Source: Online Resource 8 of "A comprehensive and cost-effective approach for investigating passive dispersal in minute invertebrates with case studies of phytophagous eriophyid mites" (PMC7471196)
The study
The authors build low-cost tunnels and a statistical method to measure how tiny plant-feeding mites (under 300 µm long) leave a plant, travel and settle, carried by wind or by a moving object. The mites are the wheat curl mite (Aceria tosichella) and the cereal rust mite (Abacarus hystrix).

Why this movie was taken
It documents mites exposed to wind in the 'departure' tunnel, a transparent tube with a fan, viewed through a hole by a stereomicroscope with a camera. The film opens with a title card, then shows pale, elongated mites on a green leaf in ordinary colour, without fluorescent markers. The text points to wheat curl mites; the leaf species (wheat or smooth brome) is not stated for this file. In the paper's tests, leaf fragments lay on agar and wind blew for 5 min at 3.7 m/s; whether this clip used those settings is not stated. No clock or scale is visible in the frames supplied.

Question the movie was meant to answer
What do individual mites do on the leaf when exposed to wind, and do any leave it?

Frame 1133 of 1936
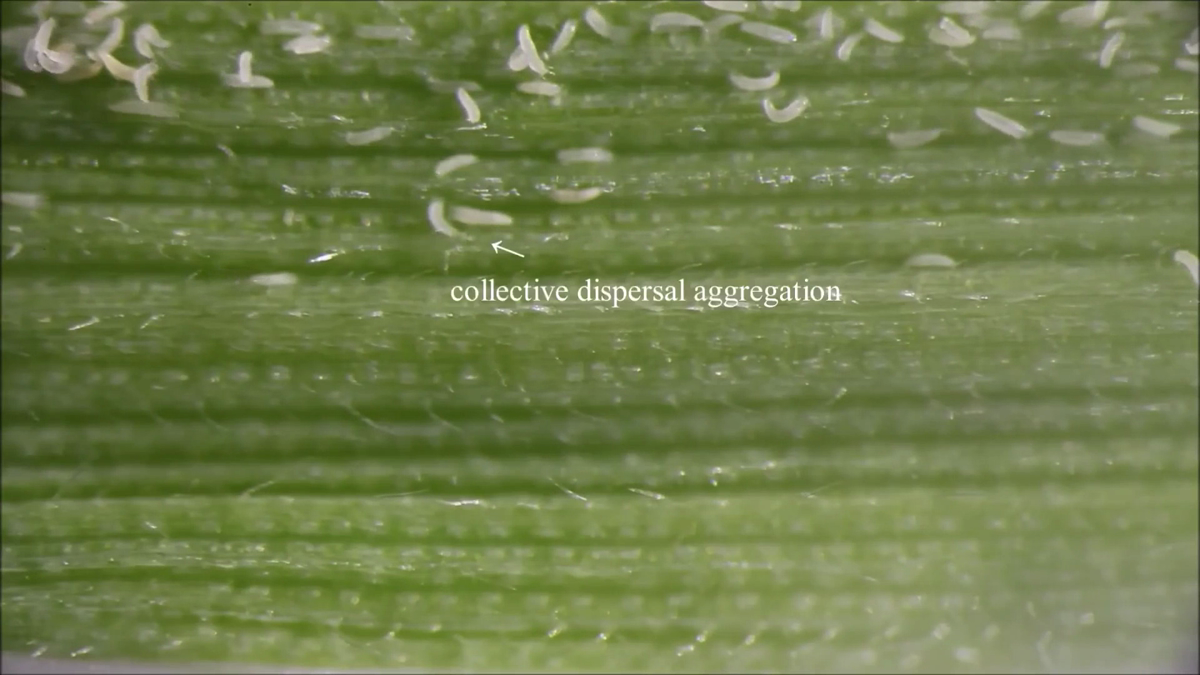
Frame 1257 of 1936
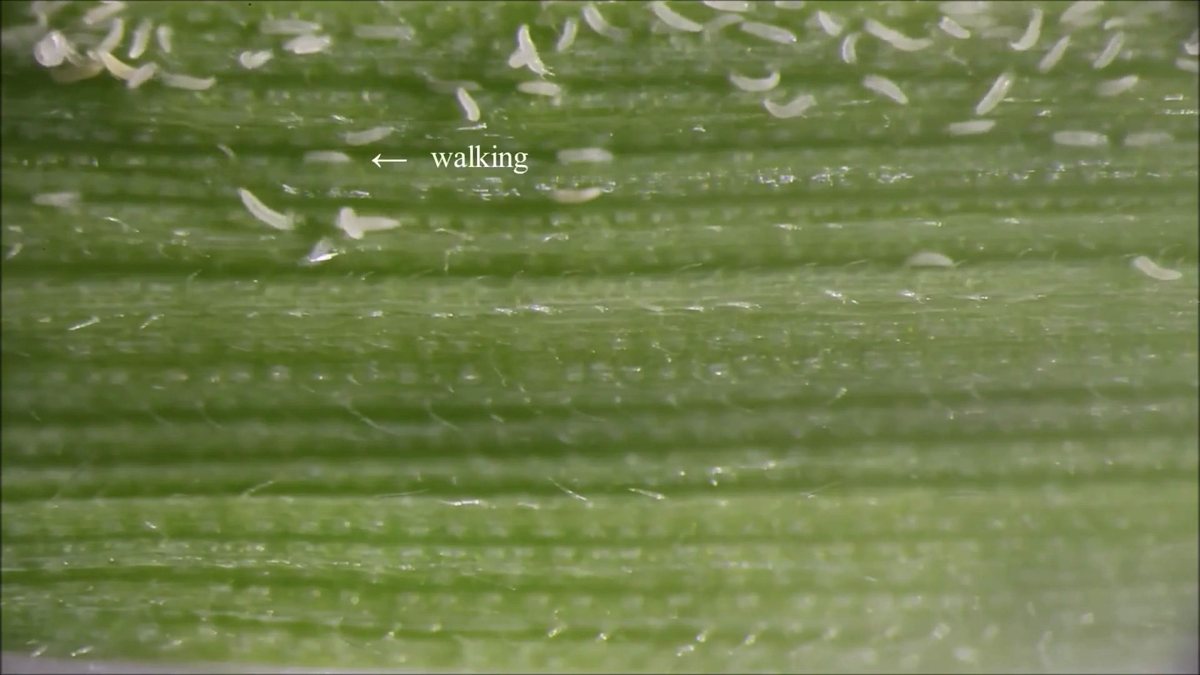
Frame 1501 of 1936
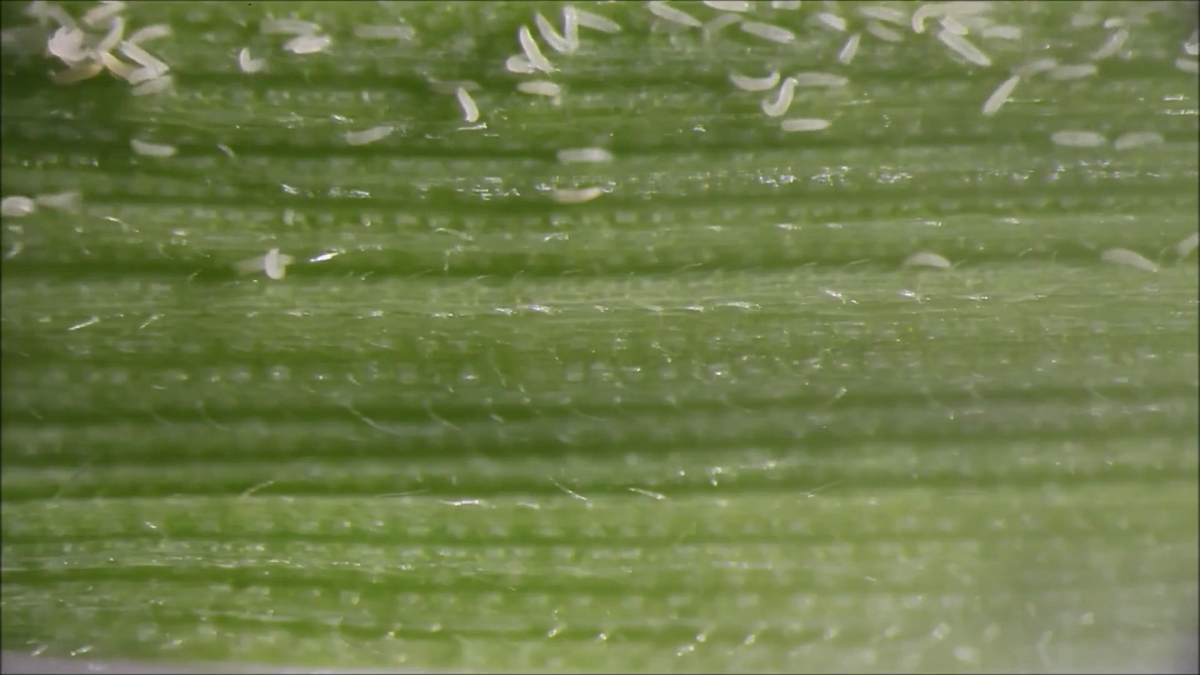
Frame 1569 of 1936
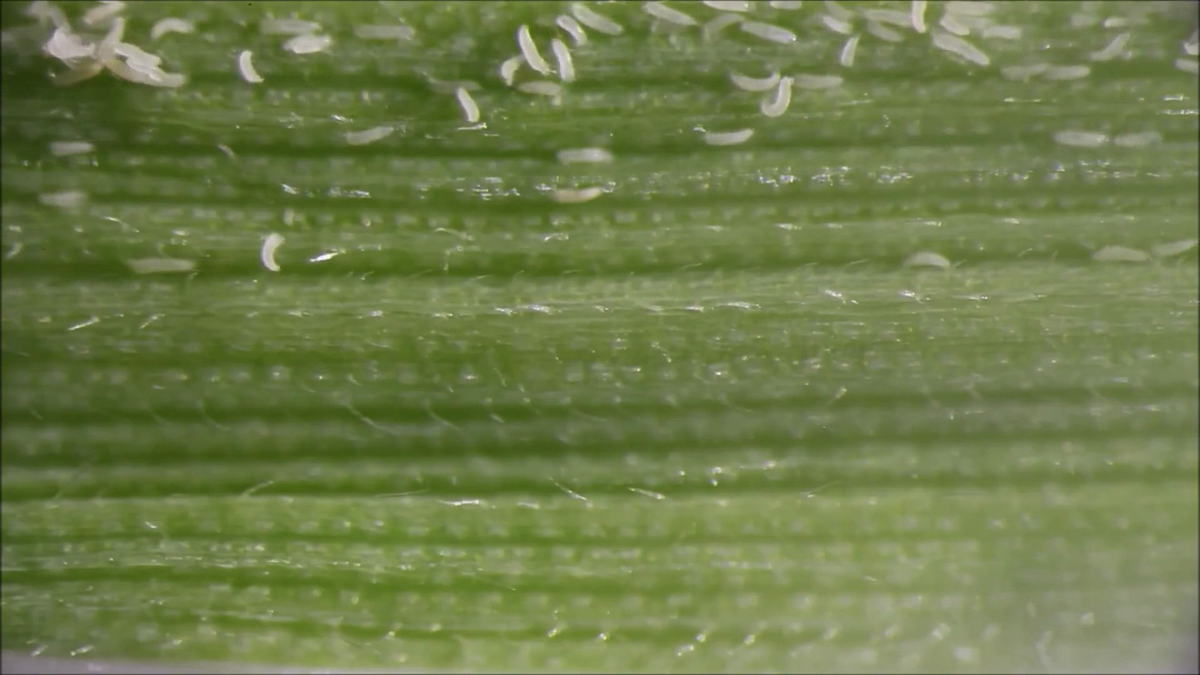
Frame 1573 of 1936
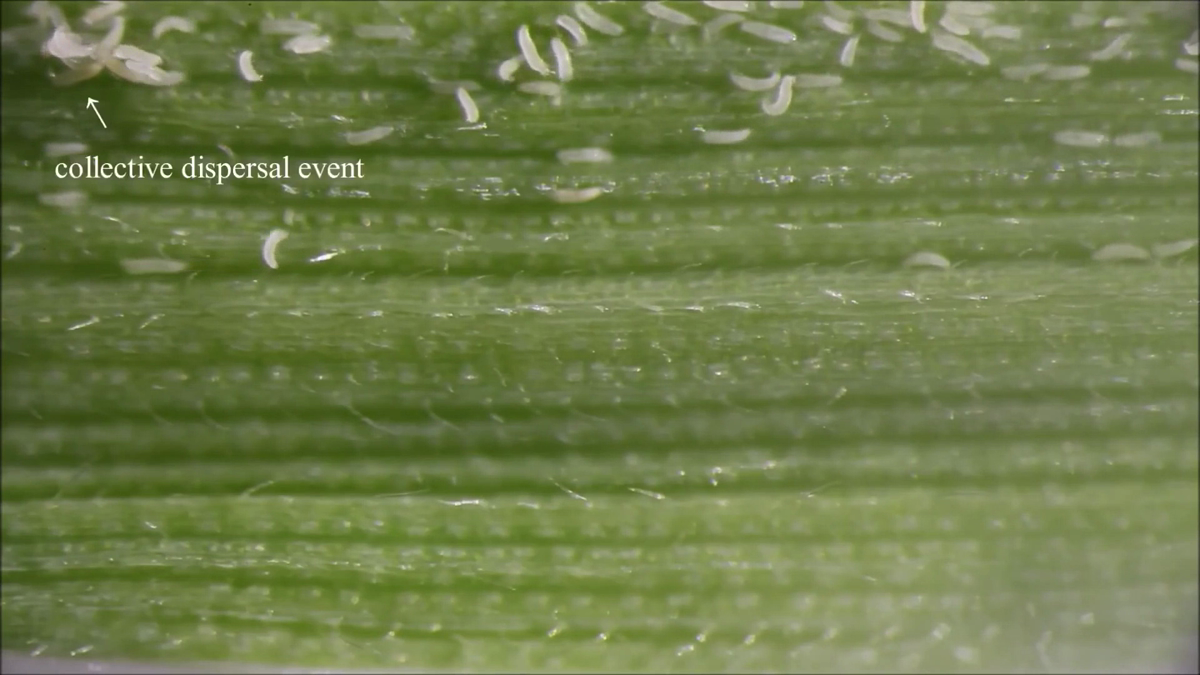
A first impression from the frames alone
One mite apparently rides another for several body lengths along a groove. Seen: a walker meets a curled mite, the two overlap, and the pair moves steadily in the walker's original direction until it nears the edge of view still joined, passing a stationary mite. The rider looks short and thick, as a raised or looped body would. Inference: this could be accidental clinging, a social contact or a way for one mite to be lifted into faster air. No launch occurs, so a dispersal function is not shown.

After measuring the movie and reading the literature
A small mite rides on a walking mite
In one of four clear meetings between plant-feeding mites in a wind-tunnel film, a smaller mite that had been curled upright moved onto a larger passing mite and was carried about six and a half body lengths before leaving the view.

What cannot be tested comes first: there is no still-air film, legs and suckers are not resolved, sex and stage are unknown, and the pair is not launched in view. What follows is one event.

Wheat curl mites leave plants on the wind, and are known to rear up and join into chains. Here a larger mite walks left along a groove at 3.07 px/frame towards a smaller one that is curled upright. They touch at about frame 1121-1125. Over some 90 frames the small mite leans across while its lower end stays on the leaf, then comes free and lies across the walker's front. The joined pair travels 426 px, about 6.5 walker lengths, to the picture edge (frames 1213-1505). They are not walking in file: the walker's dim front shows ahead of the rider, which at 1421-1445 forms an arch with a dark gap below and both ends on the walker. The first reader's observation stands, except that travel is uneven (0.86-1.76 px/frame) and its end is not seen.

It is not the rule. Of four clear contacts inspected, one gave a ride. A left pair parted, a right pair joined end to end in place, and a second stacked pair shifted little before the lower mite walked out and left the upper one behind.

The authors' caption calls the riding pair a 'collective dispersal aggregation', and their later paper defines a chain as two or more attached mites. An earlier one requires three. A known chain with one member still walking is the best account (about 55%); accidental clinging (about 30%) is not excluded. Mating is unlikely, since sperm is left in packets. Wind as mover is unlikely but not ruled out: a clump flew rightwards while the pair went left as the walker had, yet the tunnel photo puts the fan on the right and image orientation is unknown. The walker's halved speed after loading cannot show a cost, as other movers vary from 0.2 to 3.7 px/frame.

The source text passages read, Figs 3 and 5 and Fig. S3 do not show riding; the other movies are renderings. The nearest paper opened, PMC8752673, describes attachment but not carriage in the passages read; the nearest riding case is aphids. Laska et al. 2019 was not read. What may be new is small: an aggregation of two can walk. Paired filming with and without wind, at higher magnification, would test whether riders launch more often.

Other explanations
1. Accidental clinging when a walker pushes under a raised mite, no dispersal role: about 30%. For: the second stacked pair parted without lasting carriage, and 3 of 4 contacts gave none. Against: the long ride and prior upright posture. It looks the same as rival chain formation on the leaf.
2. Wind pushing or helping the pair: about 7%. Against: the pair keeps the walker's earlier course, and a clump leaving the upper-left cluster reappeared down and to the right within 4 frames (1625-1629), suggesting wind to the right. For: that is one event; Fig. S3 shows the fan on the right of the microscope, but image orientation is unknown, so wind direction is unresolved.
3. Juvenile riding, as in aphids: about 4%. The rider looks shorter, but may be foreshortened or a small adult.
4. Mating or guarding: about 2%. Sperm is passed by spermatophores without copulation (PMC8752673).
5. Two mites walking in file or overlap in projection: about 2%. The arch with both ends on the walker speaks against it.
6. Predation or cannibalism: below 1%, from plant-feeding biology (established knowledge).

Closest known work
Nearest: PMC8752673 (opened), WCM chains of 'two or more individuals' attached by caudal suckers or legs in wind; dispersers found in small joined groups, mostly adult females. Same: attached pair, presumably same species. Left as new: only that one member keeps walking and carries the other, seen once; not found in the passages read.
PMC5478656 (opened): WCM standing erect and forming chains of three or more mites, counted; standing rose in wind. No carriage in the passages read.
PMC7471196 (source, opened): labels the pair.
PMC8604871 (opened): WCM dispersal succeeded by wind, not vectors; no riding found by keyword.
PMC6072864 (opened): WCM review; no chain passage found.
PMC6282293 (opened): young pea aphids ride walking adults; calls same-species phoresy rare. Same: a smaller animal boards a walking conspecific. Differs: other animal, after dropping from the plant, unrelated to wind.
PMC3077419 and PMC3797074 (search openings only): spider-mite silk balls for group dispersal.
Laska et al. 2019 did not come up in the search and was not read.

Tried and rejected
First blob tracker jumped to the neighbouring pair at about frame 1281; replaced. Other walkers as a speed control were too few and mixed to test a load cost. Search for repeats within the film found three contact episodes without lasting carriage. Other movies hold no mites. Inference of wind direction from one flying clump is weakened by the fan position in Fig. S3 with unknown image orientation. No frozen or spliced frames in the interval. The earlier 80% for chain formation was lowered to about 55% after the count.

